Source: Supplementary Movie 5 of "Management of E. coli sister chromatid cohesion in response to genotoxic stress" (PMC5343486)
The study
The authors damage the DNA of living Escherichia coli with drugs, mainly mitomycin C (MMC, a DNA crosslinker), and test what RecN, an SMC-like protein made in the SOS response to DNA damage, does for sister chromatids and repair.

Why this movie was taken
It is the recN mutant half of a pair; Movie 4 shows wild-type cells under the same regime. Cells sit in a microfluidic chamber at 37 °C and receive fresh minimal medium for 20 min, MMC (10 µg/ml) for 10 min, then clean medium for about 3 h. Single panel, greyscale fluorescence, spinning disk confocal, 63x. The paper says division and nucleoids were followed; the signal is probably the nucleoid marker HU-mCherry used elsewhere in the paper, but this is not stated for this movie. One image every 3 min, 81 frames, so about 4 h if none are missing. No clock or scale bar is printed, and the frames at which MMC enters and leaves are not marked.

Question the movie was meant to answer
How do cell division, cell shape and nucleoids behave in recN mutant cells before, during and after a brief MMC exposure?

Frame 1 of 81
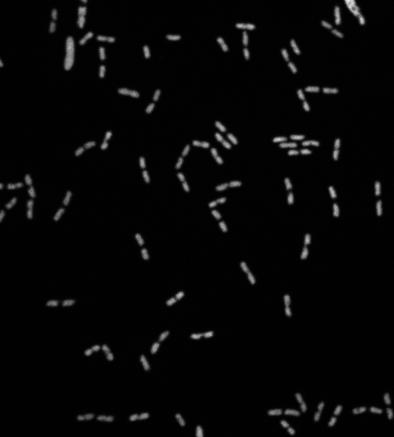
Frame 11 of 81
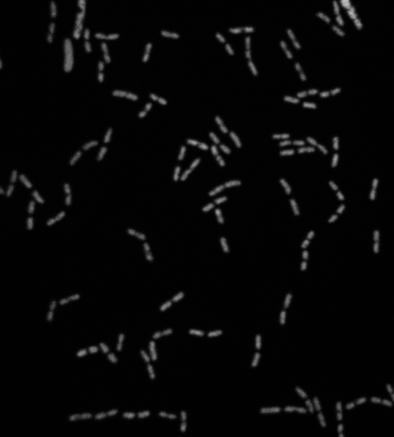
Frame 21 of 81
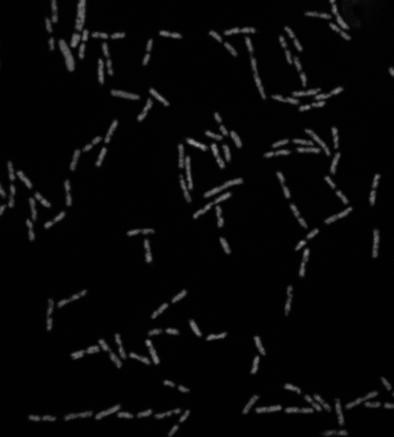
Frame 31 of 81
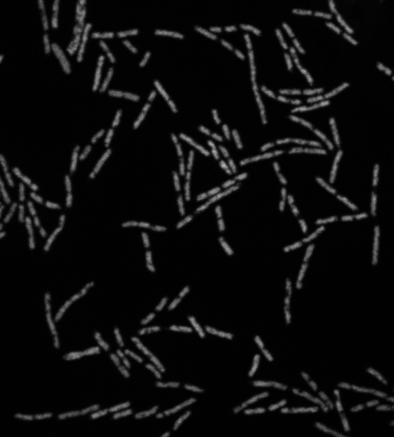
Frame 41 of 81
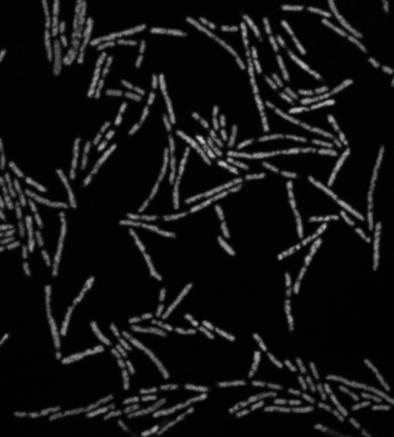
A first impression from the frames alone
Sister nucleoids transiently merge and reopen in cells lacking RecN. Seen: these rods are two-lobed up to about frame 12, read as nearly continuous strands around frames 17-21, and in one of them clear gaps are back by frames 26-31. Known: bringing separated sister chromatids back together after MMC is the activity proposed for RecN. Inference: a short-lived, RecN-independent merging, or decompaction followed by renewed segregation, may occur in the early SOS window. The frames at 14-17 are dimmer and softer, but frames 19-21 are sharper and still show continuity.

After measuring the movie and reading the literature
Nucleoid gap fills and reopens without RecN
In one of the two bacteria pointed out, and in about five others, the dark gap between two DNA masses fills soon after the drug and opens again later, but the masses spread into the gap instead of being drawn together as they usually are in normal cells.

What could not be tested comes first. The movie has no labelled sister loci and no membrane marker, so whether sister chromosomes actually met cannot be known. What can be tested is whether the two DNA masses move towards each other as the gap between them closes.

The observation holds for one of the two rods. In the upper rod the midcell gap is about half to two thirds deep until frame 14, largely filled in frames 15-24, and deep again from frame 26. Focus does not explain it: rod width is stable, strong artificial blur leaves most of the gap, and the neighbouring rod's gap stays deep. The lower rod does not fit. Its central gap is deep through frame 20, then fills as a different gap opens. About six of 47 tracked recN gaps close and reopen convincingly by eye, against one of 24 followed from frame 2.

The interpretation as merging fails the test. Wild-type cells are the positive control: their median gap depth collapses from 0.61 to 0.12 in five frames, and in 25 of 35 measured closing gaps the lobes draw together. In recN none of 10 measured closing gaps shows a sustained approach, and none shortens. The upper rod, measured separately, keeps lengthening while its gap fills. So in these recN cells the DNA most likely spreads into the gap. Renewed segregation after the pulse is the natural reading of the reopening, but it is inferred.

Some measurements go the other way. The upper rod fills within one 3-min frame, with a 6% approach lasting one frame, and another recN cell shows a similar 12% dip. The test would miss approaches that short. Ten of 35 wild-type closers also show no approach, so the argument rests on the group, not on any single cell. All recN numbers come from one movie.

The source paper already reports this behaviour. Its table scores 85% of drug-treated recN cells as direct decondensation and 10% as merging, and 15% show stable or transient focus regression. It states that merging depends on RecN. Its lineage diagrams from these microfluidic runs mark compaction in wild type. The supplement adds no nucleoid data for this experiment. Later work finds no compaction in recN after a mitomycin pulse and some RecN-independent partial compaction after ciprofloxacin.

What remains new is small: the reopening after a pulse in about six recN cells, described but not explained. The finding is largely ordinary and the word 'merge' should be dropped.

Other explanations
1) Brief RecN-independent approach or pairing in a minority (about 15%). For: onset near that of wild type (frames 14-16); one-frame dips in the upper rod and track 26; Fig. 3d 10% merging and Fig. 3b 15% focus regression in recN; Discussion allows another factor. Against: 0 of 10 sustained approach.
2) Focus or dimming (<5%). Against: stable width, blur test, neighbouring deep gaps, closure in sharp frames 19-23.
3) Lower rod only: movement, side-by-side contact or division. Undecided, since cell borders are invisible.
4) Ordinary gap fluctuation (a few percent). Against: 1 of 24 before/early against about 6 of 47 after; but counts are small, and the early tracks run into the drug period.

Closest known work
PMC5343486 (source, opened) is nearest: same mutant and drug; tabulates direct decondensation and a 10% merging class. Differs: scored data are continuous MMC, and reopening after a pulse is not followed. What is left as new is only that description, from one movie.
PMC10165496 (opened, passages): 20 min MMC then recovery; recN does not compact its nucleoid and filaments.
PMC12462666 (opened, passages): ciprofloxacin; a small fraction of recN cells reach a less dense midcell compaction, quarter-position compaction can start without RecN. Different drug.
PMC10714372 (opened, passages): 90 min MMC, recN cells show decompaction and nucleoid gaps/fragmentation, another possible reading of the later multiple gaps.
Odsbu & Skarstad 2014 is cited, not opened.

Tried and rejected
Isolated-cell length tracking (recN 0 of 7 shortened, wild type 3 of 5) was not limited to closing gaps and is replaced by a check. A first, slower version of that test gave no output. In a check the upper rod itself became unmeasurable after frame 16 (lobes longer than the search range), so it relies on a check. The raw merge-reopen count (10 of 47) is noisy and must not be read as a frequency; 10 of 13 recN and 35 of 41 wild-type closers were measurable and some recN closers may be tracking errors. Deepest-gap statistics on components agree but mix whole and split cells. Wild-type movie jumps between frames 23 and 24, so wild-type reopening was not used: the tracker did give 17 of 43 there, but that is affected by the jump.

